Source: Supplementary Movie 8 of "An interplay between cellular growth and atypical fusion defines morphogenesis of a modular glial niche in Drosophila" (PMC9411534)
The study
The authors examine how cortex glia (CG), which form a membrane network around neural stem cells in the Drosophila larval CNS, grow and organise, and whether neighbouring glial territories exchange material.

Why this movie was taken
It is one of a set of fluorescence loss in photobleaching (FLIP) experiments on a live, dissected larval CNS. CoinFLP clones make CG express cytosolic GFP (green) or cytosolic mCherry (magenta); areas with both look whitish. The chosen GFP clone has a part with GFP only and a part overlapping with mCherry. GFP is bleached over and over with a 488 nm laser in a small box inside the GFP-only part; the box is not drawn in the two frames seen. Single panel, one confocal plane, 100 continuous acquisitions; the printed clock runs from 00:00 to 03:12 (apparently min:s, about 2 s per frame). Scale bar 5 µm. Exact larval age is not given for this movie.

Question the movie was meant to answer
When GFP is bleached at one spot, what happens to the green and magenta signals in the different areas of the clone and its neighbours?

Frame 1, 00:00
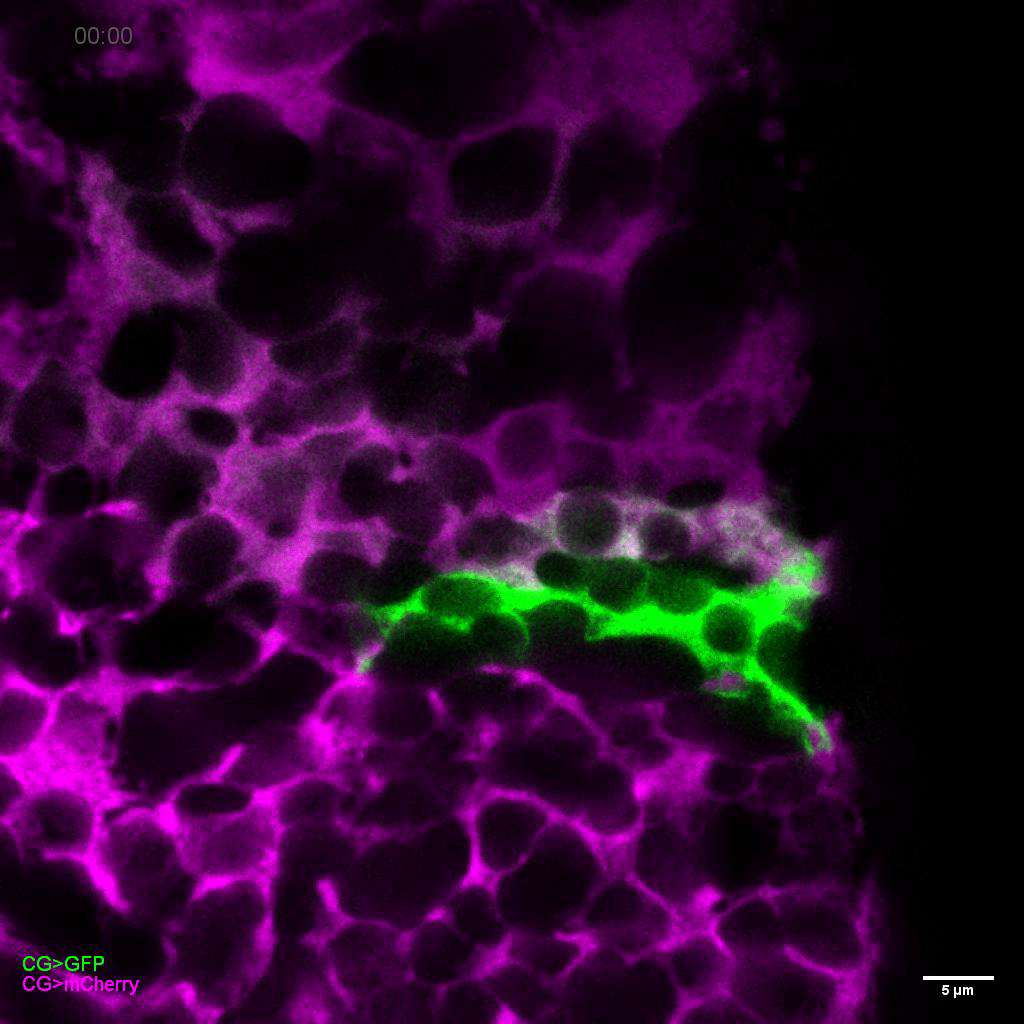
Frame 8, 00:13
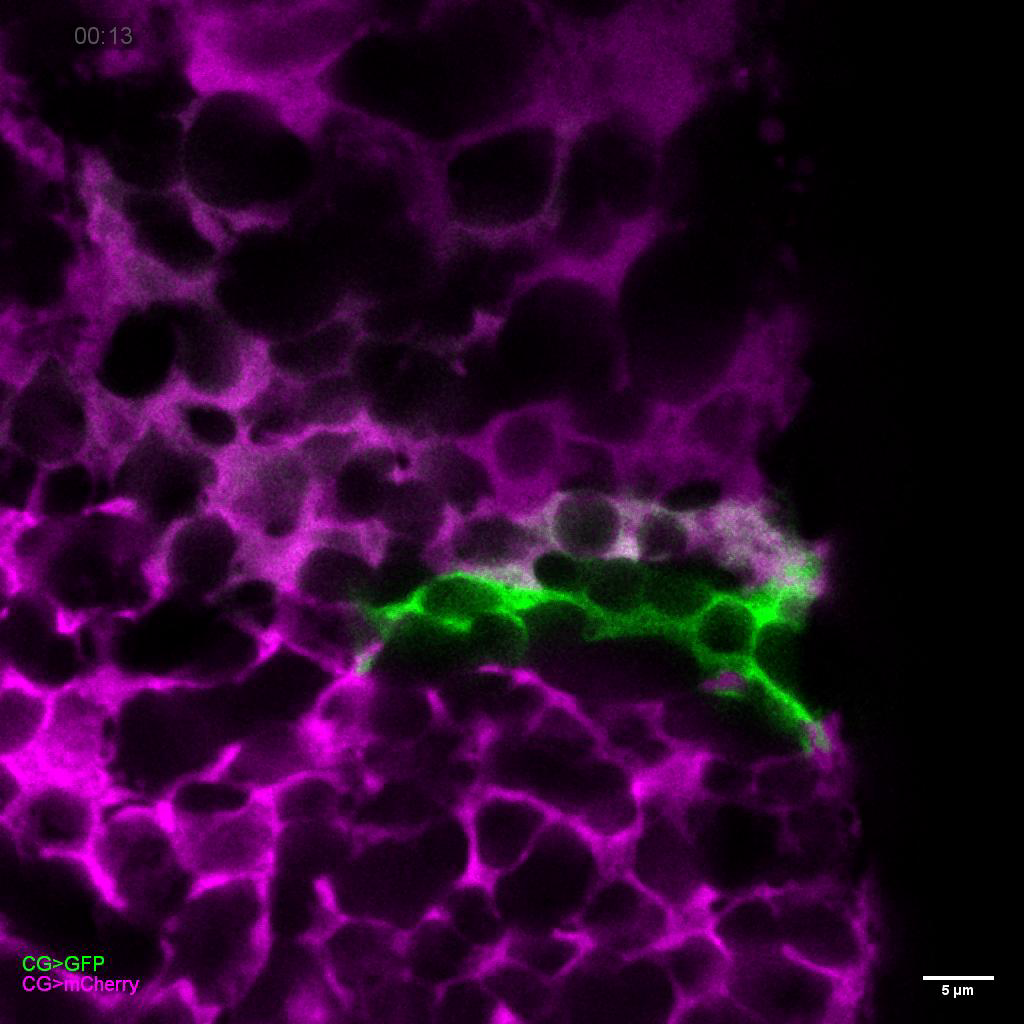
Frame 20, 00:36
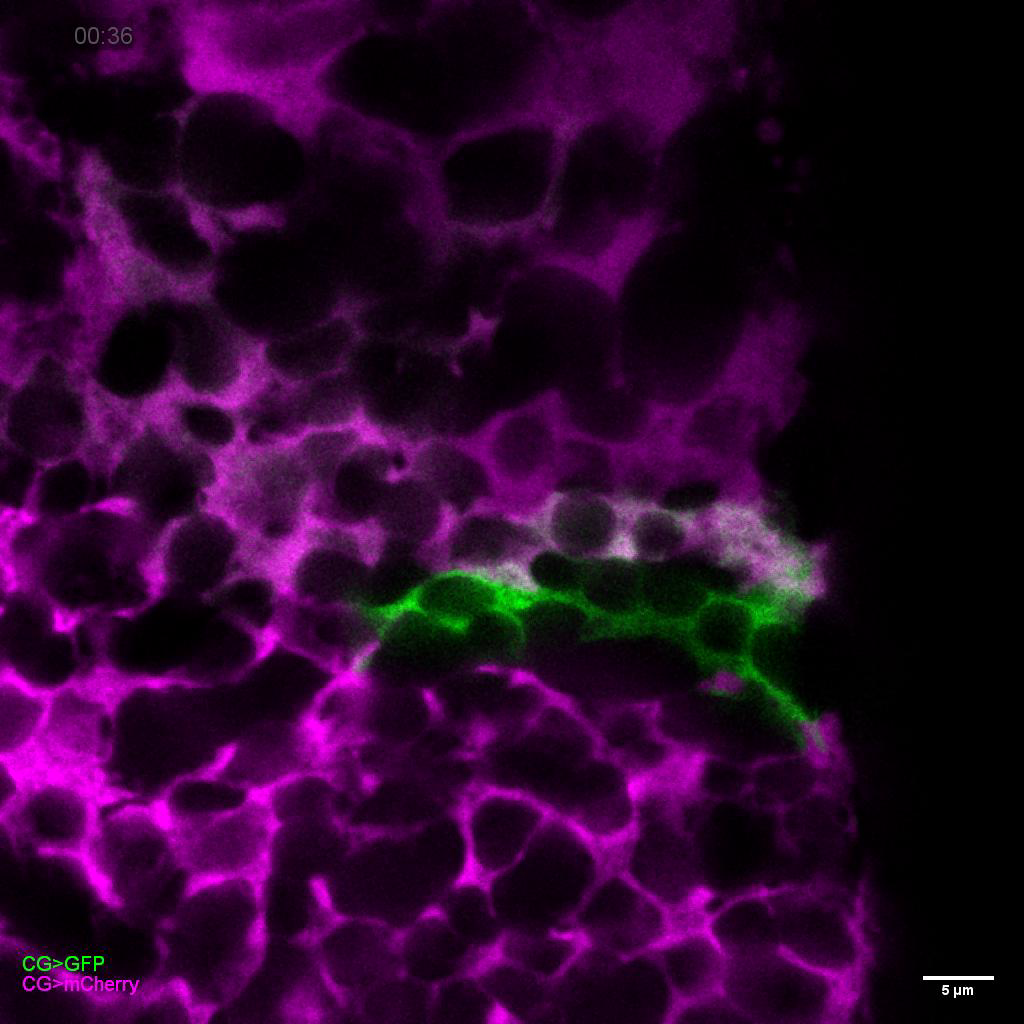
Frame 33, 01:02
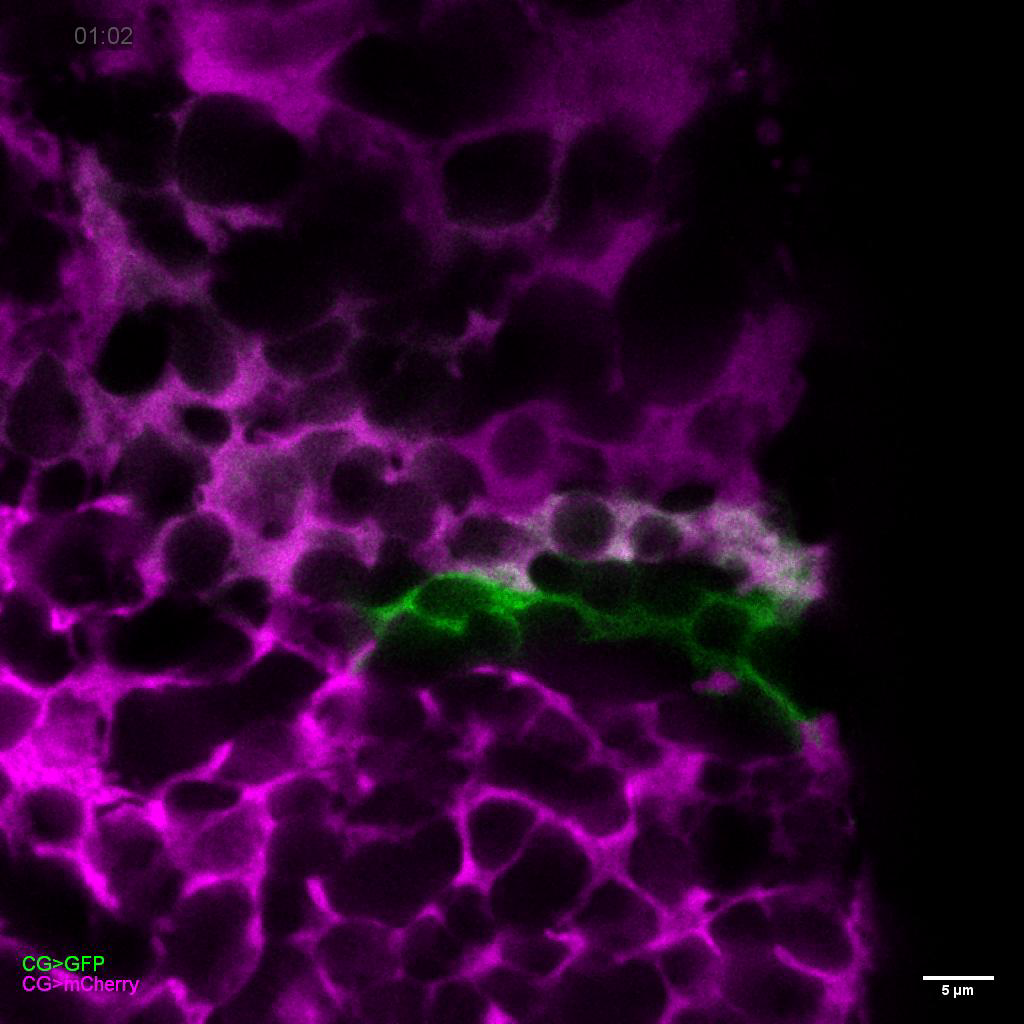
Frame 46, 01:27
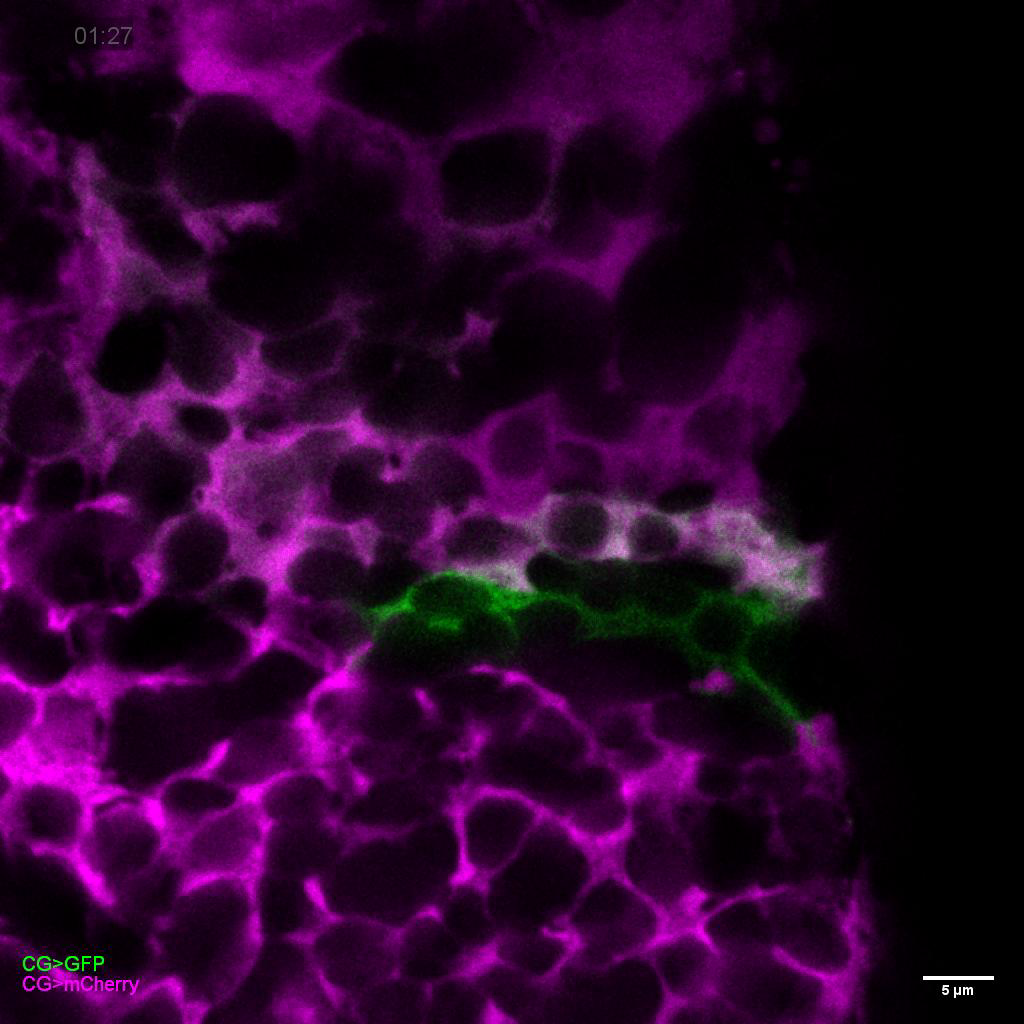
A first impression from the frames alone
Two double-labelled glial compartments keep different GFP:mCherry ratios, with a step between them. Frames: the band carries much more GFP relative to mCherry than the deeper meshwork. The change is abrupt and survives the whole movie. Established: small cytosolic proteins should even out in a continuous cytoplasm. Inference: 'double-labelled' is not one shared territory here, but at least two cytoplasms that acquired both proteins separately or in different doses. The background treats the overlap as one area. Different fusion partners, different numbers of recombined chromosome copies in polyploid glia, or a fusion later closed off would all fit. The earlier notes say companion bleaches of apparently the same clone drain each region separately, which supports the split.

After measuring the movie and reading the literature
Two doubly coloured glial zones, already published
In one fly brain clone, the glia carrying both green and red protein form two neighbouring zones with different colour balances that hardly exchange protein over two to three minutes, which the source paper names, bleaches one at a time and reports.

What could not be tested comes first. The files hold one clone, in single planes, over minutes. There is no z-stack, no nuclear or DNA count, no history of the clone, and no movie in which GFP is bleached inside the band. How the two zones arose is therefore untested.

The observation holds for that one clone. In Movie 8 the glia carrying both colours form a band beside the green strip, median GFP:mCherry 0.68, and a deeper meshwork at 0.23; mCherry is nearly equal in both and mCherry-only glia read 0.01. Clipping is negligible. The step lasts the movie but shrinks, to 0.54 against 0.23. It is less clean than the first reader wrote: the band is graded from 0.48 at its top to 0.96 beside the strip, and its top edge ends near the meshwork value. The rise at the junction takes about 3.5 um at one level and about 10 um at another, so 'abrupt' is fair at tissue scale only.

The reading as two cytoplasms is supported on this time scale, about 90%. In 3 of 3 bleaches placed in one zone or the other, the target lost 69-81% and the other zone 2-13%. The highest of these, 9-13% GFP from the band, lies within the change seen where nothing was targeted. The reader's refutation, GFP draining from one region when the other is bleached, was tried in one direction by the authors and was not met. Overlap in depth may add to the gradient, as earlier FLIP in fly muscle warns, but it does not explain why the band's mCherry stays when the meshwork's is removed.

None of this is new. The paper names H GFP and L GFP and concludes that a sharp diffusion barrier separates them. Fig. 6, Supplementary Fig. 6 and Supplementary Fig. 7 show the zones, the numbers and the single channels, and the reviewers discussed them. Two of the reader's candidate origins are in the Fig. 6 legend; polyploidy is considered and argued against. The remark that the overlap is treated as one area fits the background text, not the paper.

A side doubt, whether the paper's meshwork-to-strip link is all diffusion, was retested with one mask for three movies. The early fall of the strip is larger in Movie 11 (22-28%) than in the controls (7-18%), and the part nearest the meshwork keeps falling. That counts against my doubt, which I have lowered to 0.2. It does not touch the separation of the two zones.

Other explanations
1. One continuous cytoplasm with slow mixing or an internal barrier. For: H is graded. Against: bleaching drains the target 69-81% and the other side 2-13%. About 7%.
2. Optical overlap with the strip or with other glia above and below. For: H's ratio rises towards the strip; H loses 33% when the strip is bleached; van Gemert 2009 showed loss in underlying muscle fibres lying inside the effective bleach volume. Against: H's mCherry stays when L's is removed; H keeps bright GFP after the strip is drained; and H's relative GFP loss is not greatest beside the strip (55% in the slice farthest from it, 24-34% in the others), although that far slice is edge-prone. As sole cause about 3%; as a contributor to the H gradient about 30%.
3. Recombination both ways, or in different doses, in polyploid or multinucleate cells without fusion. For: the FLP driver is constitutive, and the authors attribute complete mitochondrial overlap likely to polyploidy. Fig. 5c plots complete overlap as more common than partial. Against: the authors' argument that partial overlap has to come from fusion. It is another origin for the same compartments, not an alternative to them. About 20% as contributor; untested.
4. Display scaling, clipping or bleed-through. Against: mCherry-only glia 0.01; clipping 0.24% of H, none of L. Under 1%.

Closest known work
PMC9411534 (opened; source paper): same clone, same two zones, same bleaches, same conclusion and two of the reader's candidate origins. Left over here: only the pixel ratio values, the gradient inside H, the step width and the time courses.
PMC2722729 (passages opened; van Gemert 2009): FLIP in Drosophila muscle fibres found domains for GFP-tagged mRNA, while free GFP moved throughout the fibre and the bleach reached underlying fibres. Same method; different cell, and no compartment for free protein.
PMC5754201 (not opened; search listing only): remodelling of the cortex glia niche by nutrition and stem cell signals.

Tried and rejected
Bleed-through, clipping and duplicated frames were checked and rejected; drift was corrected.
My first version gave 0.4 to doubt about the L-strip link, from masks that differed between movies. One common mask weakened it, so it was lowered. The middle part of the strip has only 151 pixels and drifts (it rises in Movie 9), so it is not relied on.
My first version also called L's GFP loss 'the same as' the mCherry-only background; that background is about 1 grey level, so the comparison is withdrawn.
Measurements that cut across the reading: mCherry-only glia lost 18-19% mCherry in Movie 10, more than H's 2-3%, and L lost 15% mCherry in Movie 11 when GFP was the target, so untargeted change of up to about 20% occurs. H's 9-13% GFP loss lies inside that range. H masks in Movies 10 and 11 are smaller because mCherry had been bleached, so their ratios are not compared with Movie 8.

